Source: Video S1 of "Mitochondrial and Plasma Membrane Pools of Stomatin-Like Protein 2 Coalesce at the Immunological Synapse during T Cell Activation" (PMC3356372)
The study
The authors ask where SLP-2, known from earlier work mainly as a mitochondrial protein, is located in T cells and what happens to it during T cell activation. They use human Jurkat T cells stably transfected with a doxycycline-inducible SLP-2-gfp (SLP-2 tagged with gfp at its C-terminus).

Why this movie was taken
It follows live SLP-2-gfp-expressing Jurkat T cells added to antigen-presenting cells (APCs; the methods name the B lymphoblastoid line LG2) that had been incubated overnight with the superantigen staphylococcal enterotoxin E (SEE, 1 µg/ml) and adhered to polylysine-coated glass-bottom dishes. The contact between T cell and APC is where an immunological synapse can form. Green is SLP-2-gfp; grey is the transmitted-light image. No label is described for the APCs. Single panel. Imaging began once a T cell:APC doublet was identified, one image every 30 s for 60 min (120 frames). No clock or scale bar is visible in the frames seen.

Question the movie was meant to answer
Where is SLP-2-gfp in a T cell in contact with an SEE-loaded APC, and does its distribution change over time?

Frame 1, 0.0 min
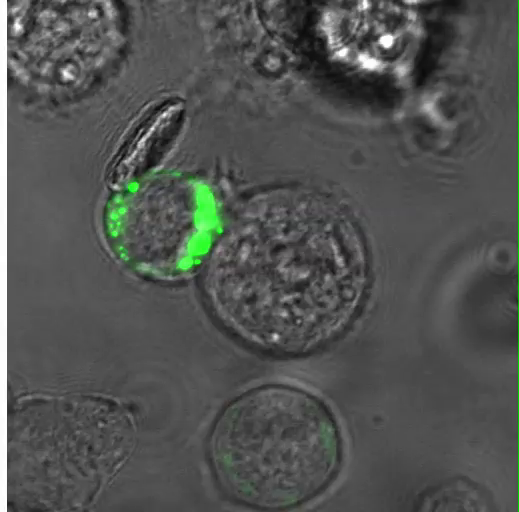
A Jurkat T cell carrying SLP-2-gfp is paired with a larger unlabelled cell, presumably an SEE-loaded APC. SEE bridges MHC class II on an APC to the Vβ8 T cell receptor on Jurkat cells, so many receptors signal at the contact without a specific peptide. In T cells generally, this signalling remodels actin, draws the centrosome toward the APC and brings mitochondria close to the synapse, where they buffer calcium and supply ATP. SLP-2 sits mainly in the inner mitochondrial membrane, but a plasma membrane pool has also been reported; the movie asks where the tagged protein goes during contact.

The T cell is already polarised: most SLP-2-gfp forms a thick, lumpy band on the side facing the APC, while smaller puncta remain at the opposite pole and a thin rim joins the two. The signal-free centre is probably the nucleus, which fills most of a Jurkat cell and confines organelles to a narrow cytoplasmic shell. The band's depth and the round puncta suggest clustered mitochondria or vesicles more than membrane alone, although saturation hides its substructure. Since filming began after the doublet formed, this asymmetry could reflect early synapse signalling or predate contact. A separate round cell nearby has only faint, scattered peripheral signal, consistent with weaker expression and no such polarisation.

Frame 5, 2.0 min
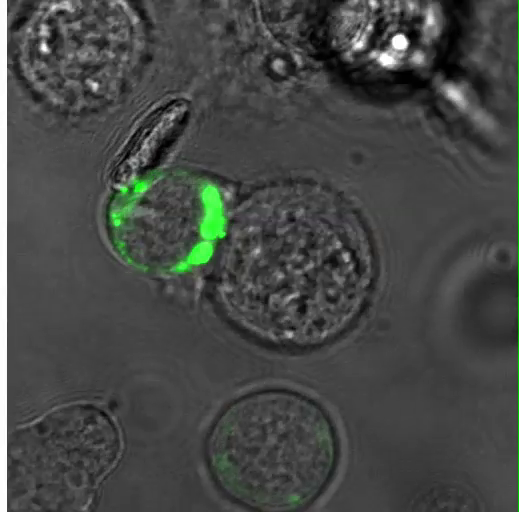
The T cell seems to be widening its grip on the APC while its main SLP-2-gfp pool stays where it was. Fine spikes at one margin of the contact give way to a continuous sheet of T cell edge that reaches the APC by 2 min, and ruffled membrane appears at the opposite margin. Actin-driven spreading, which T cell receptor signalling triggers in other T cell:APC pairs, probably drives this and would bring more receptors into contact with SEE on MHC class II.

The SLP-2-gfp band still faces the APC but becomes slimmer and more clearly divided into two lobes. This fits organelle clusters shifting within the thin cytoplasm better than a uniform sheet of plasma membrane, although cell tilt or a focus change could also reshape it. At the far pole, round puncta become smaller or more streaked, yet signal persists there, so wholesale transfer to the contact is not evident. The weakly labelled neighbour remains unpolarised.

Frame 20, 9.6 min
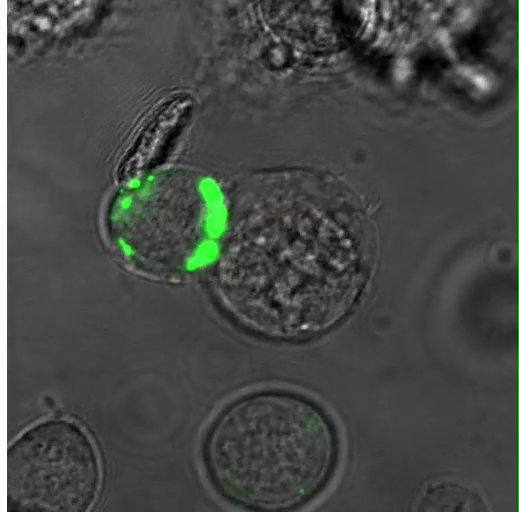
The T cell is holding its polarised arrangement: the main SLP-2-gfp pool stays against the APC for the whole interval, which suggests anchoring at the contact rather than passing drift. The band lengthens modestly into a crescent that follows the interface, its two lobes still separated by a notch. Organelles, probably mitochondria, may be packing between nucleus and synapse as the centrosome and microtubules hold them there, but saturation hides any gain in amount.

Far-pole puncta regroup without disappearing, and the thin rim joining them to the band weakens by 9.6 min. Some material could have moved along the cortex, though no punctum can be followed across, and bleaching or focus could also dim faint signal; the weak neighbour fades too.

The APC is also active: from about 6 min fine spikes appear on the margin away from the T cell, and its granular cytoplasm draws back to leave a clear border, probably an actin-rich lamella. Whether T cell contact causes this is unknown.

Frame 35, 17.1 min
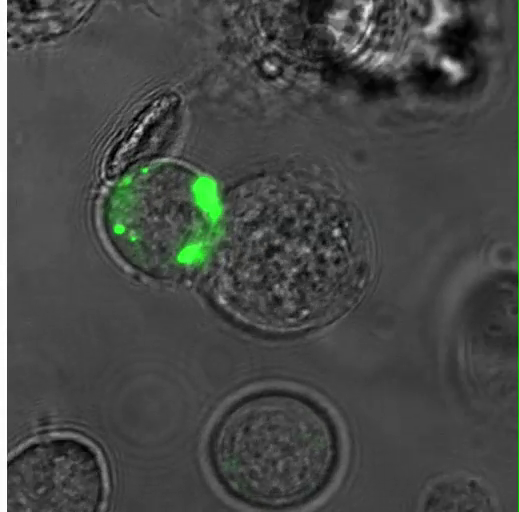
The T cell keeps most of its SLP-2-gfp at the APC but rearranges it within the contact. The lower part of the long lobe thins and breaks up from about 11 to 13 min, and by 17.1 min two compact lobes sit toward the margins of the contact, joined by a dim, diffuse bridge. Mitochondrial clusters probably slid aside or out of the optical plane within the thin cytoplasm. In cross-section, two lobes could be a ring around the synapse, but one plane cannot show that. The earlier anchoring idea therefore fits the pool as a whole better than its individual parts.

Far-pole signal persists as a broader haze with one compact punctum, so full transfer to the synapse is still not supported. Haze at both poles and altered APC texture suggest that focus drift contributes.

Fine projections appear on the T cell beside one contact margin from about 14.6 min, probably renewed actin-driven protrusion. The APC loses its distal spikes and its granular cytoplasm refills much of the clear border, so that protrusive phase was transient.

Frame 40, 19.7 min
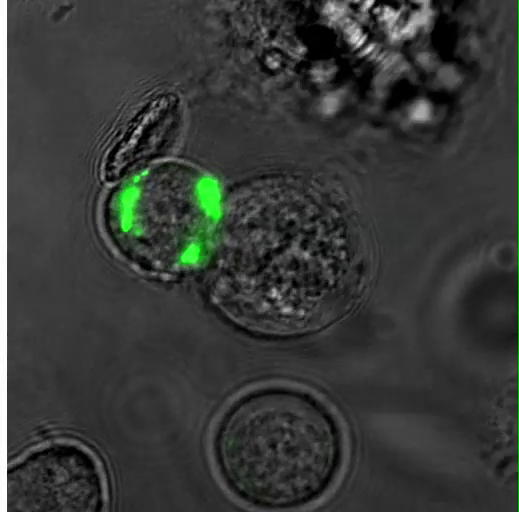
The T cell now carries two strong SLP-2-gfp pools, because the material at its far pole gathers into a compact body while the contact pool stays in place. From about 18.2 min the far-pole haze sharpens into clumps, the lone punctum shifts toward them, and by 19.2 min they form one elongated band. This takes about a minute, too fast for new synthesis, so existing organelles probably clustered or rolled into the optical plane. The contact lobes change much less, which makes a simple focus shift a weaker explanation, though cell tilt remains possible. The band lies inside the cell edge, as expected for mitochondria pressed against the nucleus rather than plasma membrane.

At the synapse the upper lobe holds, while the lower lobe shrinks slightly and the bridge between them fades. Nothing is seen crossing between poles, so these changes need not be linked. SLP-2-gfp is now better described as bipolar than as concentrated only at the APC.

The APC's granules pull back from part of its distal margin again, so its clear border seems to come and go.

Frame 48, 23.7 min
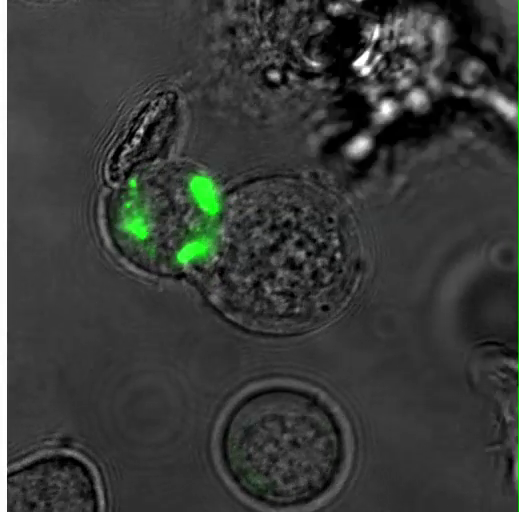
The T cell loosens the SLP-2-gfp body at its far pole while keeping the contact pool in place, so the compact band seen at 19.7 min was short-lived. It becomes lumpy by 20.2 min, round puncta stand out by 20.7 min and form two short rows by 21.2 to 22.2 min, and these give way to one patch, a few puncta and haze by 23.2 min. As it loosens, the far-pole pool also slides inward and along the cell toward the lower contact margin, by about a fifth of the cell's diameter. Discrete beads that regroup and drift within minutes fit individual mitochondria or vesicles moving in the thin perinuclear cytoplasm better than a plasma membrane patch.

At the synapse the upper lobe stays compact, while the lower lobe lengthens along its margin from about 22 min, with a dim bridge between them. The balance therefore tilts back toward the APC, but no puncta visibly cross. Local regrouping, cell tilt or slow rotation of the T cell's contents could explain these changes as well as transport between poles.

The T cell briefly puts out fine spikes beside the contact at 21.2 min, and the APC raises small ruffles or blebs on its distal side by 23.2 min; the two remain attached throughout.

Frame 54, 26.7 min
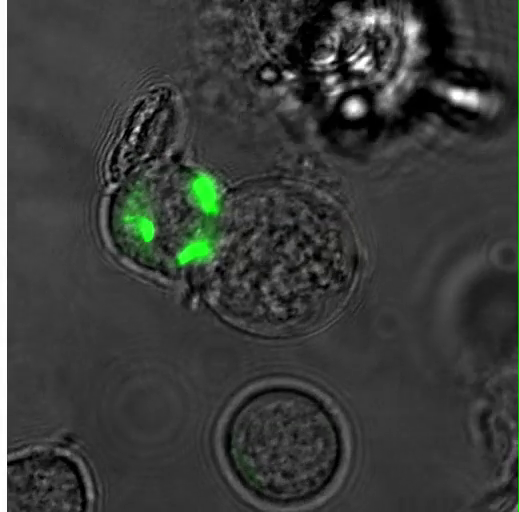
The T cell keeps its two SLP-2-gfp lobes at the APC while its far-pole pool condenses again, so the contact pool is the steadier of the two. Both lobes hold their places near the margins of the contact, with only a faint bridge between them. At the far pole, the lower end of the loose patch tightens into a compact body by 24.2 min, and this body persists to 26.7 min without scattering, sliding slightly farther inward. A separate round punctum stands outside it from 24.7 to 26.2 min and then blends into haze. Mitochondria probably packed together beside the nucleus, leaving a few outliers, and their continued drift suggests they are less tethered there than at the synapse. Again nothing visibly crosses between the poles, and the late haze may partly reflect focus.

The APC pushes out a rounded, probably bleb-like protrusion from its upper margin, away from the contact; it enlarges by about 25 min and looks flatter and less distinct by 26.7 min. Cortical actin remodelling could drive this, but its link to the synapse is unknown. The T cell also extends short projections beside the lower contact margin by 26.7 min, so its edge there remains active.

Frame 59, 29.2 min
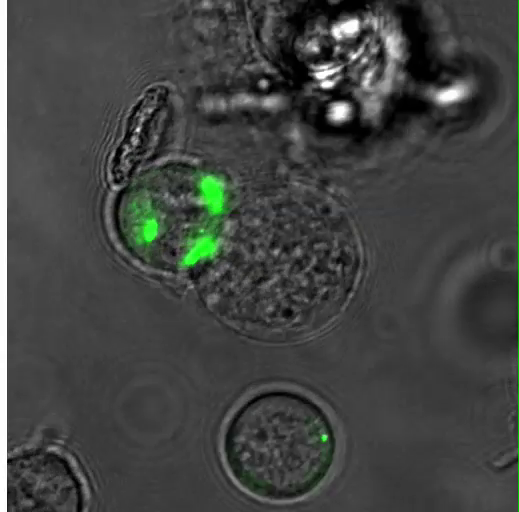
The T cell keeps both SLP-2-gfp lobes at the APC, and the compact far-pole body goes on holding together. That body becomes rounder and drifts a little farther inward, with only faint haze and fine puncta beside it. It has now lasted about five minutes, longer than the earlier cluster, which suggests steadier packing of mitochondria against the nucleus. At the synapse, the lower lobe extends toward the dim bridge from about 28.2 min without clearly growing, the gap stays open and nothing visibly crosses between poles.

The weakly labelled neighbour, with no APC attached, gains a faint peripheral arc from 27.7 min and a bright punctum within it by 28.7 min. Organelles there probably clustered or moved into focus; changed cell outlines suggest some focal shift. Compact SLP-2-gfp can therefore appear without a visible synapse, so clustering alone is not evidence of T cell activation.

The APC keeps a low, ruffled fringe on its upper margin, while the T cell's short projections beside the lower contact largely withdraw.

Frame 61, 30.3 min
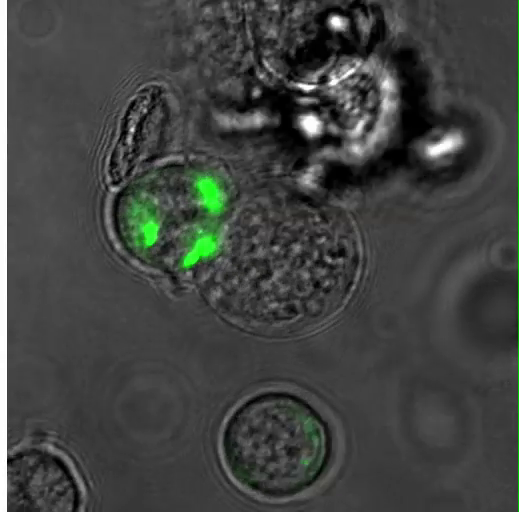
The T cell holds its three-part arrangement, with two SLP-2-gfp lobes at the APC and one body at the far pole, so the contact pool remains stable after half an hour of filming. The lobes barely change, and the dim bridge between them stays open. The far-pole body stretches slightly and its edges loosen, with haze persisting beside it. This is probably a small local rearrangement of mitochondria, too slight to call another scattering cycle.

The weakly labelled neighbour loses its bright punctum by 29.7 min but keeps a faint peripheral arc, which looks more beaded by 30.3 min. The compact signal seen there was therefore brief, probably an organelle passing through the optical plane, and makes a weaker comparison with the T cell's lasting clusters than the last note implied.

The T cell raises small, blunt ruffles again beside the lower contact margin by 30.3 min, probably actin-driven. Out-of-focus material drifting over the APC's upper margin now hides whether its fringe persists.

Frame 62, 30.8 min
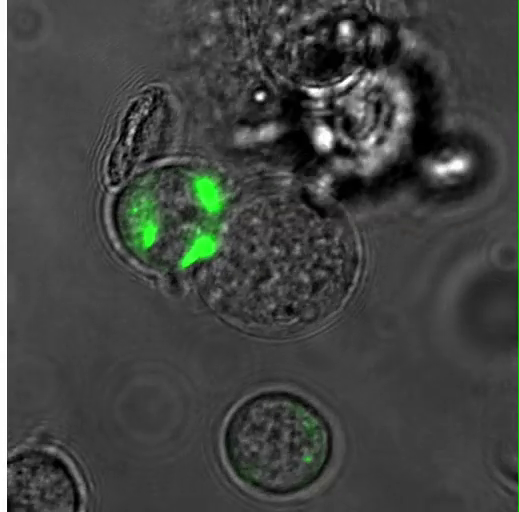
The T cell keeps its three SLP-2-gfp pools in place over these 30 s, and both lobes at the APC stay put with the dim gap between them. The lower lobe looks a little more compact, a change too small to count as recruitment. At the far pole, the body narrows and part of the haze beside it resolves into fine puncta. Individual mitochondria there are probably shifting around a persisting cluster, or a slight focus change has sharpened them. Either way, the far-pole material still looks more mobile than the contact pool, and nothing visibly crosses between poles.

The weakly labelled neighbour again shows a small punctum in its faint arc, which fits organelles moving in and out of the optical plane without a synapse. The T cell's blunt ruffles beside the lower contact margin persist with a slightly altered outline. Above the APC's granular cytoplasm a paler zone is now visible, perhaps its clear border, but diffraction from the overlying debris makes this uncertain.

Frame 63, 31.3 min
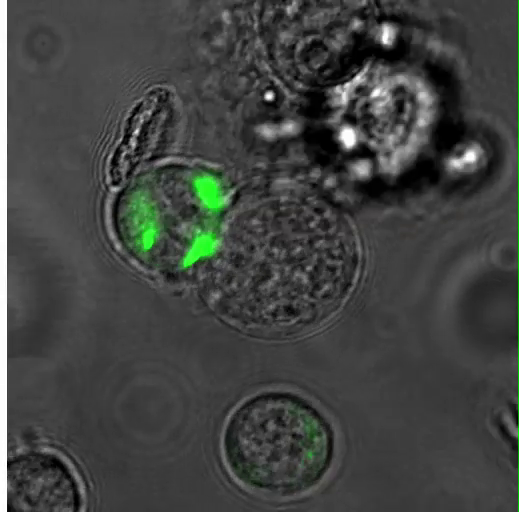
The T cell maintains its SLP-2-gfp arrangement over these 30 s. Both lobes stay against the APC with the dim gap between them, and their outlines alter too little to show recruitment or loss. At the far pole, the compact body persists while the fine puncta beside it blur into a denser haze, reversing the last frame's sharpening. Such a quick reversal fits organelles, probably mitochondria, shifting slightly through the optical plane better than a new clustering step. The weakly labelled neighbour keeps its punctum in the same place, slightly dimmer and among fainter beads along its arc, without any synapse.

The T cell's blunt ruffles beside the lower contact margin flatten, consistent with short-lived actin-driven protrusions, and a small projection may be rising beside the upper margin. As the overlying debris drifts off the APC, its granules can be seen lying close to a curved upper edge, but whether a thin clear border lies above them still cannot be told from diffraction.

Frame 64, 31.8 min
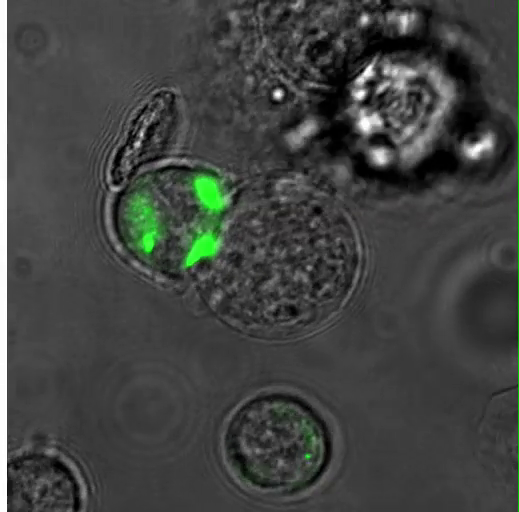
The T cell again keeps both SLP-2-gfp lobes against the APC, with the dim gap between them, while its far-pole material loosens slightly. The compact body there shrinks, and the neighbouring haze becomes grainier, with fine puncta showing again. Some mitochondria may be spreading out of the cluster, but 30 s earlier the same region changed the opposite way, so small shifts through the optical plane explain this equally well. The weakly labelled neighbour's persisting punctum also brightens without any synapse, which fits that reading. Nothing visibly crosses between the T cell's poles.

With the overlying debris farther away, the APC shows a pale, ruffled cap above its granules, bounded by a faint outer edge. The paler zone noted at 30.8 min was therefore probably a thin, actin-rich border, perhaps the fringe seen at 29.2 min. The cap lies away from the contact, so nothing here links it to T cell signalling.

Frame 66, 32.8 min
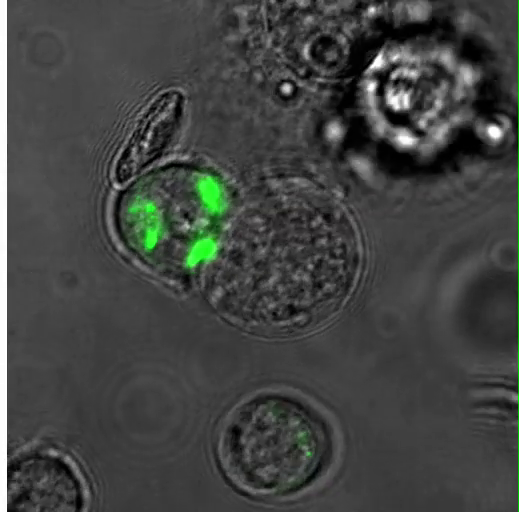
The T cell still keeps its two SLP-2-gfp lobes at the APC, but both become slightly trimmer: the lower one draws in its pointed end by 32.8 min and the bridge between them dims. At the far pole, the haze resolves into discrete puncta from 32.3 min and the compact body lengthens again, so the loosening at 31.8 min did not lead to dispersal. Mitochondria there may be regrouping beside the nucleus, but the sharper puncta and dimmer bridge could both come from a small focal shift. The weakly labelled neighbour's changing outline and texture support that caution. Nothing visibly crosses between poles, and neither lobe clearly gains material.

Beside the lower contact margin, the T cell's uneven edge smooths into a single tapered corner by 32.8 min, probably through continued actin remodelling. The APC retains its pale upper cap as the debris moves away, which further supports a real cell border there.

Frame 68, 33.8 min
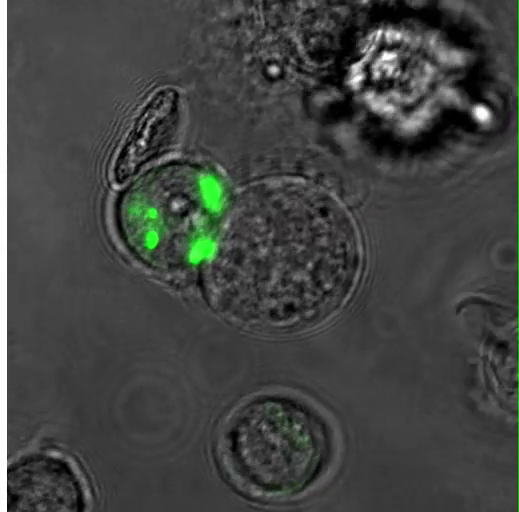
The T cell keeps its two SLP-2-gfp lobes against the APC while its far-pole cluster rearranges again, so the contact pool remains the steadier one. The elongated far-pole body shortens by 33.3 min, and by 33.8 min it is a compact, rounded mass with a second round punctum above it, set in haze. Mitochondria there probably gathered or rounded up beside the nucleus. The lobes barely change. The bridge between them is slightly clearer, but nothing crosses between poles. A focal shift could contribute, because a refractile body, perhaps a vesicle or nuclear structure, appears in the T cell's centre and the weak neighbour's punctum blurs into a faint mesh.

The APC's granules now reach a sharp upper edge, so the pale cap has refilled or left focus. Small ruffles lie outside that edge, and a faint, rounded bleb-like outline appears on the upper distal side by 33.8 min, probably local cortical remodelling. The T cell's tapered corner beside the lower contact becomes ragged again, so protrusion there continues.

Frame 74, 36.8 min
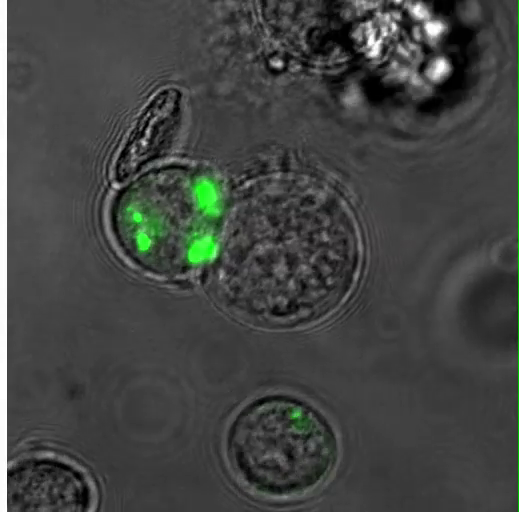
The T cell keeps both SLP-2-gfp lobes against the APC while its far-pole pair migrates slowly outward, toward the cell edge. The compact body and the punctum above it keep their order from 33.8 to 36.8 min, the punctum moving farther. Haze that lay outside them is replaced by haze on their inner side. These are probably mitochondria sliding through the thin perinuclear cytoplasm, though slow cell rotation could contribute because the upper lobe also shifts slightly away from the APC. The movement is not toward the synapse, so it gives no support to far-pole material feeding the contact pool. The lower lobe becomes rounder and the dim bridge persists.

The T cell's ragged lower corner mostly smooths by 35.3 min. The APC's bleb-like outline shrinks to a small rounded profile and is no longer distinct by 36.3 min, while upright spikes or ruffles become clearer on its upper margin, fitting continued cortical remodelling. The refractile body in the T cell vanished within 30 s, so it was probably a focal effect rather than a stable structure.

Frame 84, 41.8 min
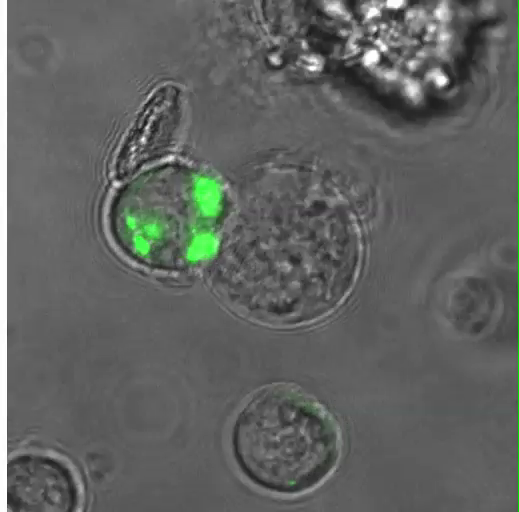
The T cell keeps both SLP-2-gfp lobes against the APC while its far-pole pool gains a third compact cluster. The punctum and lower body there hold their order and barely move farther outward. The haze on their inner side gathers from about 39.3 min, becomes a distinct patch by 40.3 min and persists at 41.8 min. Dispersed mitochondria probably packed together beside the nucleus or rolled into the optical plane. The patch forms in place, with nothing crossing from the contact. The upper lobe becomes broader and blockier by 39.3 min, but saturation and the brighter last frame prevent reading this as recruitment.

The APC's protrusive activity spreads along its upper margin to the distal shoulder, where fine spikes are clear by 40.3 min and form a broader ruffled fringe by 41.8 min. Its granules draw back near the upper edge at 39.3 min, refill by 40.3 min, then thin again, consistent with repeated, probably actin-driven, remodelling. The weak neighbour's punctum gives way to a faint arc without any synapse.

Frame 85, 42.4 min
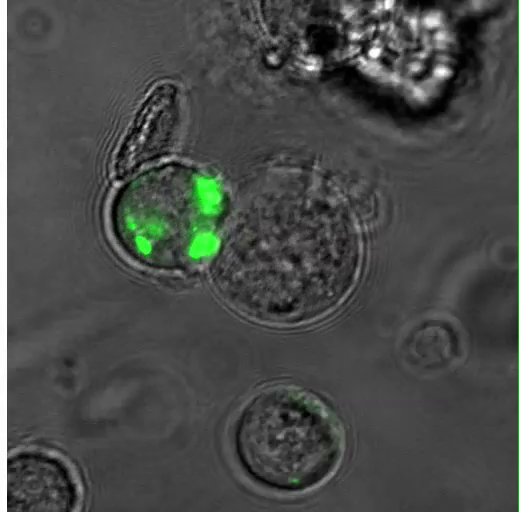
The APC pushes its distal shoulder outward: the ruffled fringe seen there at 41.8 min becomes a broader, rounded lobe with its own outer edge, and a spike on the upper margin lengthens. Growth within 30 s fits actin-driven ruffling or a bleb lifted by cytoplasmic pressure. The granules stay out of a pale zone beneath the upper margin, as expected for an actin-rich cortex. The protrusion faces away from the T cell, so a link to the synapse remains unproven.

The T cell keeps both SLP-2-gfp lobes against the APC, with little change in shape. At the far pole the lower body stays compact, but the third cluster fades back to haze and the punctum shrinks. Those mitochondria probably loosened or left the optical plane. The frame at 41.8 min was unusually bright, but the cluster had begun to shrink before it, so the fading is not just a return to normal brightness. Nothing visibly crosses toward the contact.

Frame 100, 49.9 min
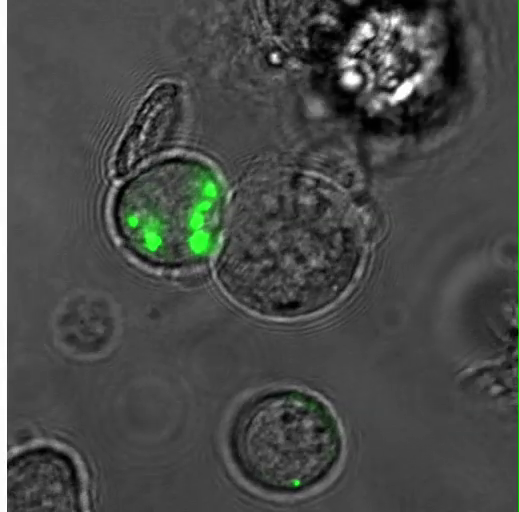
The T cell reorganises its synapse-side SLP-2-gfp from two lobes into a beaded chain, so these lobes were less fixed than earlier notes suggested. The upper lobe begins to shrink at about 43 min and has lost roughly a quarter of its bright area by 44.9 min, while the lower lobe extends upward into the old gap from about 44 min. A punctum appears between them by 45.9 min, separate beads span the gap by 47.4 min, and they persist at 49.9 min. Mitochondria from both lobes probably spread along the narrow cytoplasm between nucleus and contact, perhaps on microtubules. The T cell's changing outline means focus may contribute, but signal in the centre weakens the idea of a stable ring. The bright area of the contact pool falls by about a quarter over the interval, so the chain is a redistribution or thinning, perhaps with bleaching, and not recruitment.

At the far pole, the lower body loosens, then re-forms slightly farther inward beside a round punctum; nothing crosses between poles.

The APC's rounded shoulder lobe sharpens, becomes ragged and spiky by 46.4 min, and gives way to two rounded protrusions by 48.4 min. This probably reflects actin-driven protrusion followed by pressure-driven blebbing, with no demonstrated link to the synapse.

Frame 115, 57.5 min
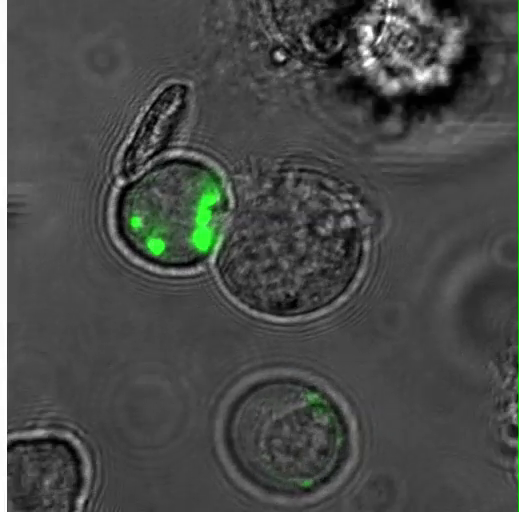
The T cell closes up its synapse-side SLP-2-gfp, turning the beaded chain into an almost continuous column along the APC. The separate upper bead dims and loses its outline by 52.4 min, the gaps fill by 53.4 to 55.0 min, and the column lasts to 57.5 min. It spans about 15% less of the contact than the chain did, because the upper end is left nearly empty. Mitochondria probably packed end to end between nucleus and contact, although saturation and the shifting focus could merge close neighbours. At the far pole the lower body swells toward the punctum beside it at about 53 to 54.5 min, then tightens again, and two compact spots remain as the haze beside them thins. Nothing is seen crossing. After nearly an hour, the contact pool is persistent but internally mobile, and the far pole has not emptied.

The weakly labelled neighbour's lower punctum fades as a small patch gathers on its opposite upper side, beside an off-centre granular interior. Organelles can thus cluster modestly without a visible synapse.

The APC's rounded protrusions collapse into ruffles by 51.4 min and largely flatten by 53.4 min, leaving a small distal bulge by 56.5 min. Blebbing followed by cortical actin repair would fit. Fine spikes also stand beside the upper contact margin at 57.5 min.

